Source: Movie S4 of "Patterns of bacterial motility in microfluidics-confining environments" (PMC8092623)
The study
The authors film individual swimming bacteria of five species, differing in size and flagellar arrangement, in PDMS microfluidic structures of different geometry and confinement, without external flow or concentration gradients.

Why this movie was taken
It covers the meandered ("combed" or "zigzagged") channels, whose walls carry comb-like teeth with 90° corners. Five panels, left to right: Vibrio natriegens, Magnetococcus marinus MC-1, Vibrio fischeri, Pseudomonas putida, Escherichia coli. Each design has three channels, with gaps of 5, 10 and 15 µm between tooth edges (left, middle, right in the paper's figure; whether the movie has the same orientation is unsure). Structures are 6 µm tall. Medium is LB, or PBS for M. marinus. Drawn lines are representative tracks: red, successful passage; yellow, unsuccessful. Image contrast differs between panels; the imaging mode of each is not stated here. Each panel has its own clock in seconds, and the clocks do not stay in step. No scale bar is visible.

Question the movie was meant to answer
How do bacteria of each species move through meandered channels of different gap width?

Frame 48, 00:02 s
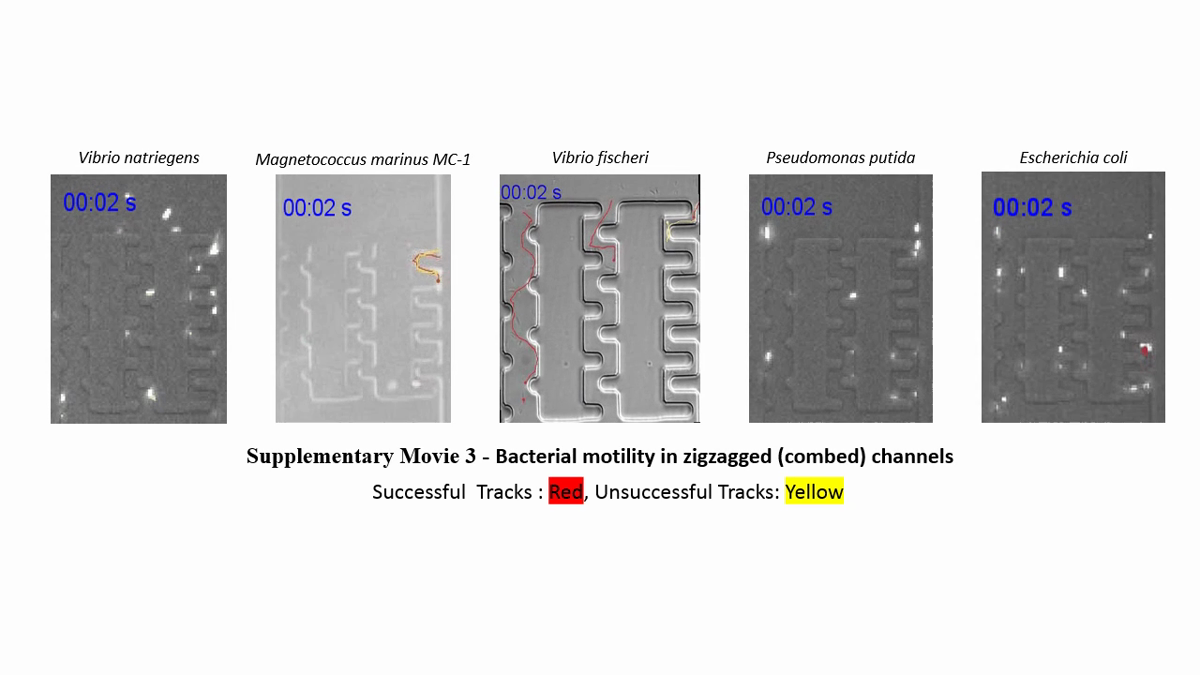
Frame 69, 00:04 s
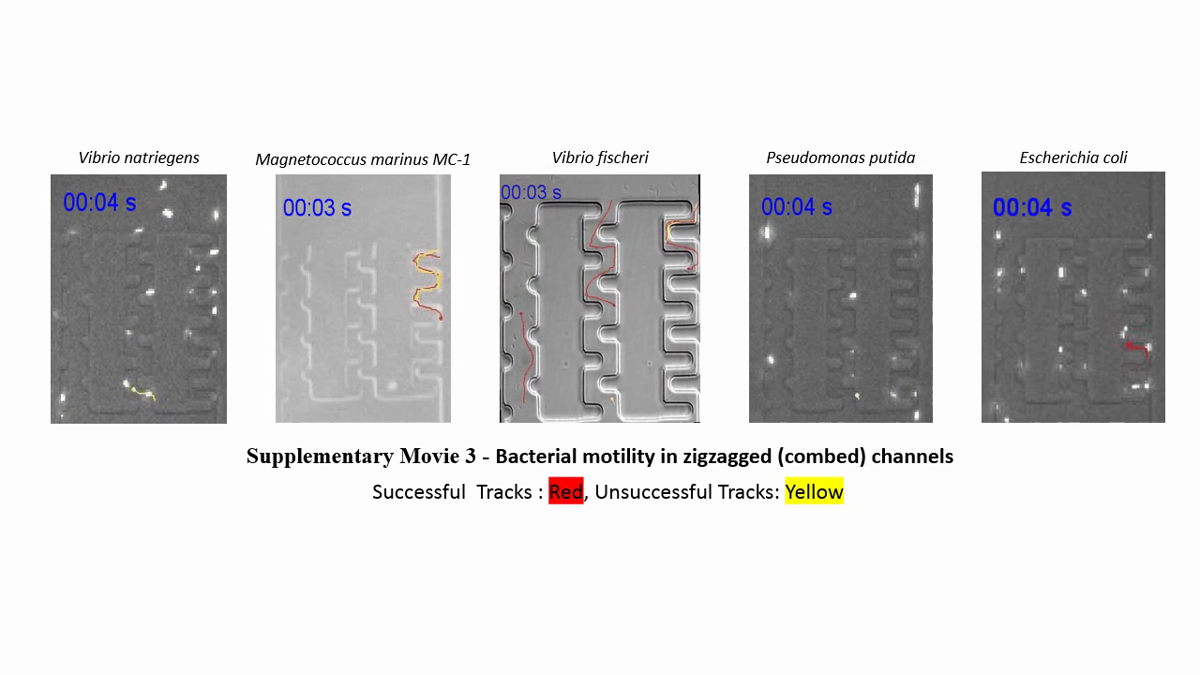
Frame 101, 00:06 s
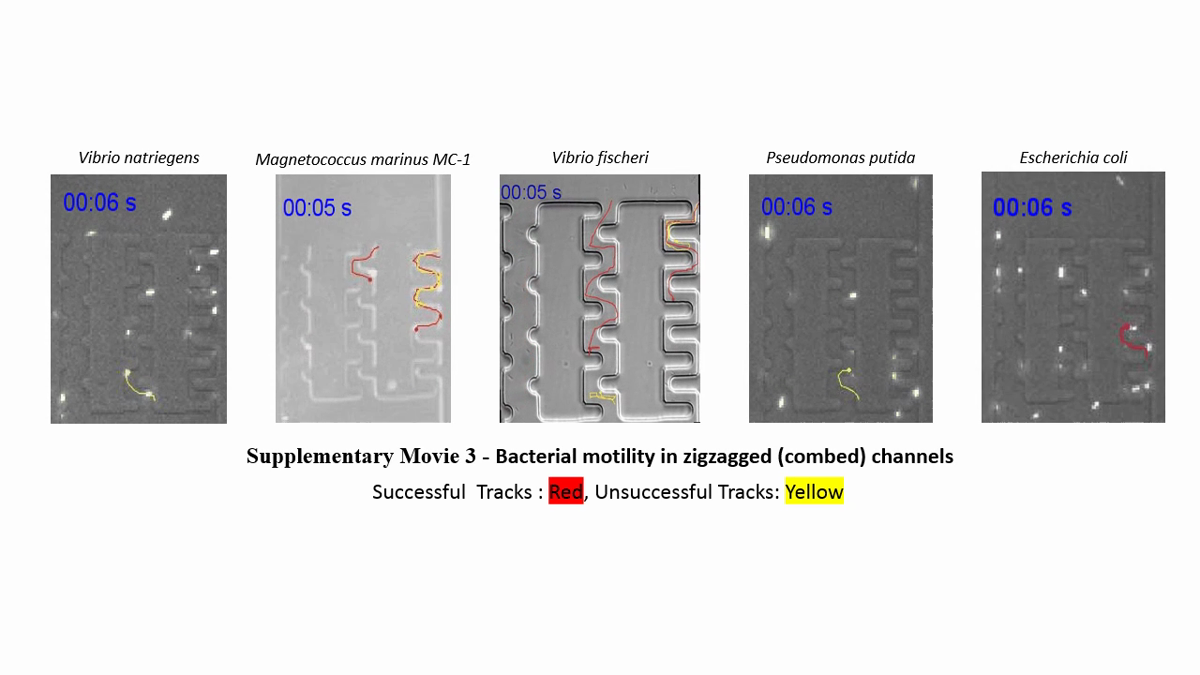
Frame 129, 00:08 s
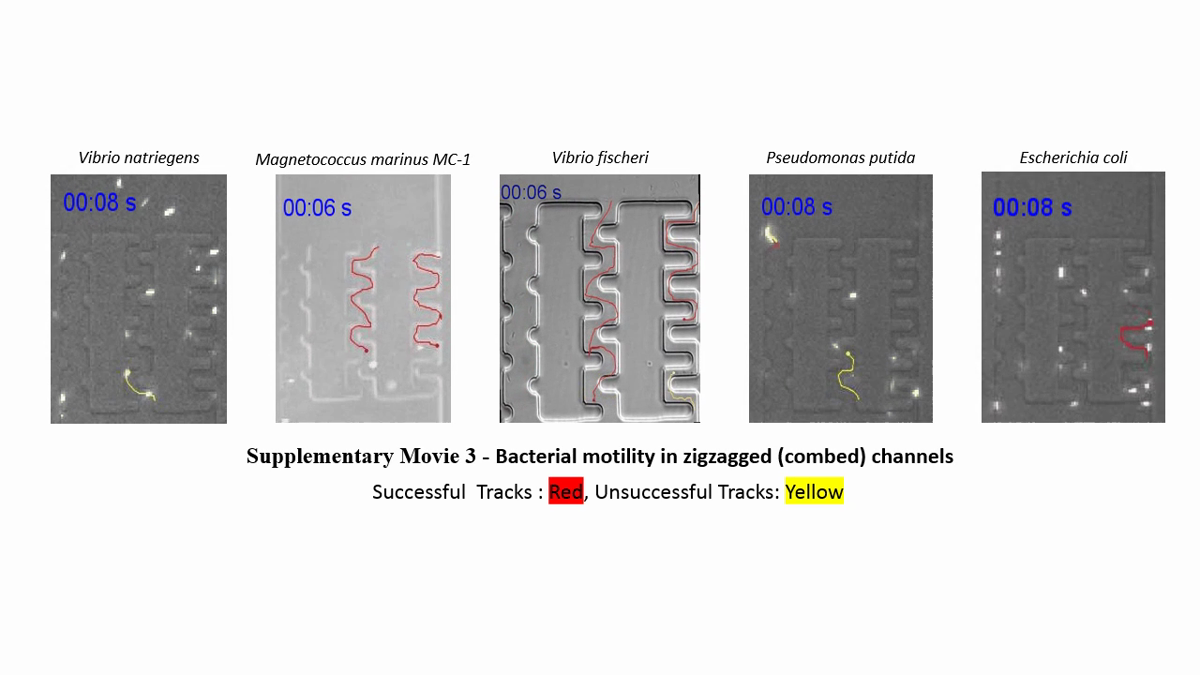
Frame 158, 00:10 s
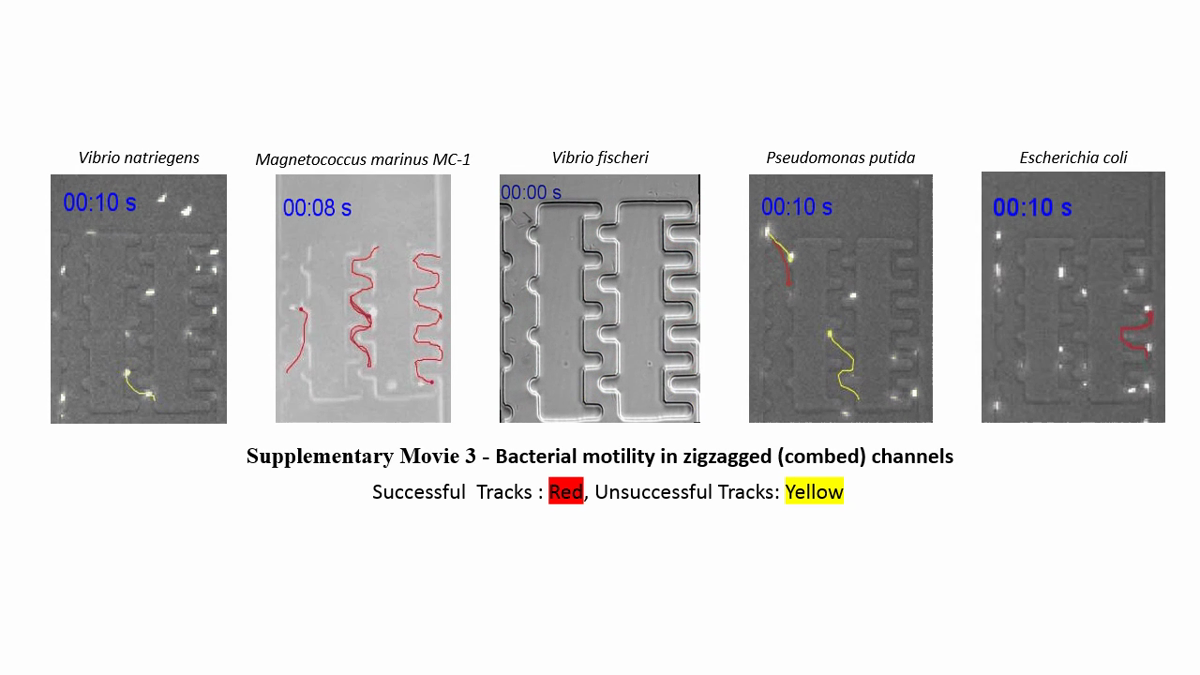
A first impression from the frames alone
A following M. marinus cell turns back near the recess where the leading cell has paused. Seen: the failing cell trails the successful one through the same bends. It turns round at about the place and time that the leader sits in an outer recess, and then retraces every bend. The notes attribute the turn to bundle reversal or corner deflection. Inference: the paused leader may itself be the trigger, through contact, blocked space or its flow field in a narrow meander. Failure would then depend on traffic as well as geometry. This is one event, and the cells lie very close to the drawn lines.

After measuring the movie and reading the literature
Do stalled cells turn back the next swimmer?
In a zigzag channel, one fast round bacterium twice came within a body length or two of another cell paused in a corner, turned round and left, but lone cells in the same channels turn back about as readily, so the paused cell cannot be named as the cause.

The decisive test, turn rate at the same tooth when empty and when occupied, cannot be run on this clip, and the nearest substitute came out against the traffic idea: 2 of 3 approaches to an occupied recess ended in a turn, against 10 of 34 visits by lone cells (p 0.24), or 5 of 12 in the same channel (p 0.57).

The event itself is real. Magnetococcus marinus is a round, fast swimmer that often fails to cross comb-shaped channels. With background removed, both cells can be followed apart from the drawn lines. The leader rests in the third outer recess from about frame 64 to 93. The follower comes within about 3 um, merges with it in the image, falls back, waits, approaches again, turns again and retraces its path. So it turned beside the leader twice. Because the blobs merge, the cells may have changed places; brightness does not settle it.

Three measurements speak against the leader as trigger. One recess earlier the pair met in the same way and one cell simply went on. One recess later the ex-leader, alone, backed out of the corner and returned. A lone cell in the middle channel turned 5 times in 22 visits with no second body in the channel. Pausing and turning at corners are what the paper reports for this species, and its 3D tracks seem to show the same. Three approaches are too few to exclude an effect.

One measurement speaks for a related effect. In Movie S2 one straight channel holds a nearly still body. Two swimmers entered, went just past it, curled round and left; the body had moved about 30 px between the events and the turning point moved with it. None of 13 complete traversals of other channels reversed (p 0.0095), and the paper's own U-turn fractions outside the 2 um channel are roughly 4-13%. But this is two events, chosen after seeing the data, in one channel that shows no empty traversal, and the body may be dead. In Movie S3 two oncoming swimmers seem to pass.

I found no occupancy analysis in the text searched or figures opened. Reversal when blocked by neighbours is known in swarming E. coli. What would be new is one stalled body turning this species in a passable channel.

Verdict: observation confirmed; cause undecided, with ordinary turning more likely. Seen: positions, distances and counts. Untested: contact, flow or flagellar mechanism.

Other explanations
1. Paused leader turned the follower by contact, flow or blocked space (about 30%). For: about 3 um separation in approach 1 and about 5 px in approach 2. Movie S2: two swimmers entered a channel with a nearly still body, went 6-9 px past it, curled round and left (frames 23-37, body y 391; frames 173-199, body y 361, turn moved with it). 2/2 against 0/13 traversals elsewhere, Fisher p 0.0095. Fig. 4C gives M. marinus U-turn fractions of roughly 4-13% for 3-8 um channels (read off bars), so two by chance is about 1-2% at most (my arithmetic). Against: the first meeting; the solo rate; the S2 comparison is post hoc, in one channel that shows no empty traversal of its own, and the body may be a dead cell or particle.
2. Identity swap (about 10%): the leader came out and the follower stayed. For: merges and brightness changes. Against: nothing decisive.
3. Annotation or splice artefact: excluded for the turns; blobs move independently of the drawn lines and the splice is at about 241.

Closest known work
Nearest opened: PMC7326100 (passages): swarming E. coli reverse when neighbours stop them; it cites Cisneros 2006, reversal at an obstacle (not opened). Same: blocked swimmer reverses. Differs: peritrichous rods in a dense swarm. Left as new, if real: the same for a bilophotrichous coccus meeting one stalled body in a channel wide enough to pass.
PMC8092623 (source, opened): same turn-backs, explained by walls.
PMC9365388 (passages): MSR-1 alone in microtraps reverses at about 0.5 per second without dependence on wall distance; solo reversal, smooth traps, no second cell. This favours the ordinary reading.
PMC7010408 (passages): MC-1 reorients within 5 ms in free fluid; no confinement.
PMC7214458, PMC12045620, PMC7299960: abstracts only.

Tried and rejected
Frames 318-343 as a repeat: replayed clip. Leader's pause at 113-140 as continuous rest: the cell left and returned while the drawn head stayed. First automatic middle-channel count: it lost frames 165-198; redone with gap-tolerant linking, 5 of 22. Resting-blob brightness to settle identity: it changes at each merge and does not settle it. Movie S3 crossings as bounces: the one checked (frames 170-184) looks like passing (by eye). Movie S3 middle tracks at 264-298: overlay artefact. A left-channel cell turning at about frame 110 with another 37 px away: too far to count. One truncated Movie S2 traversal (channel d, from frame 288) left out of the 13.

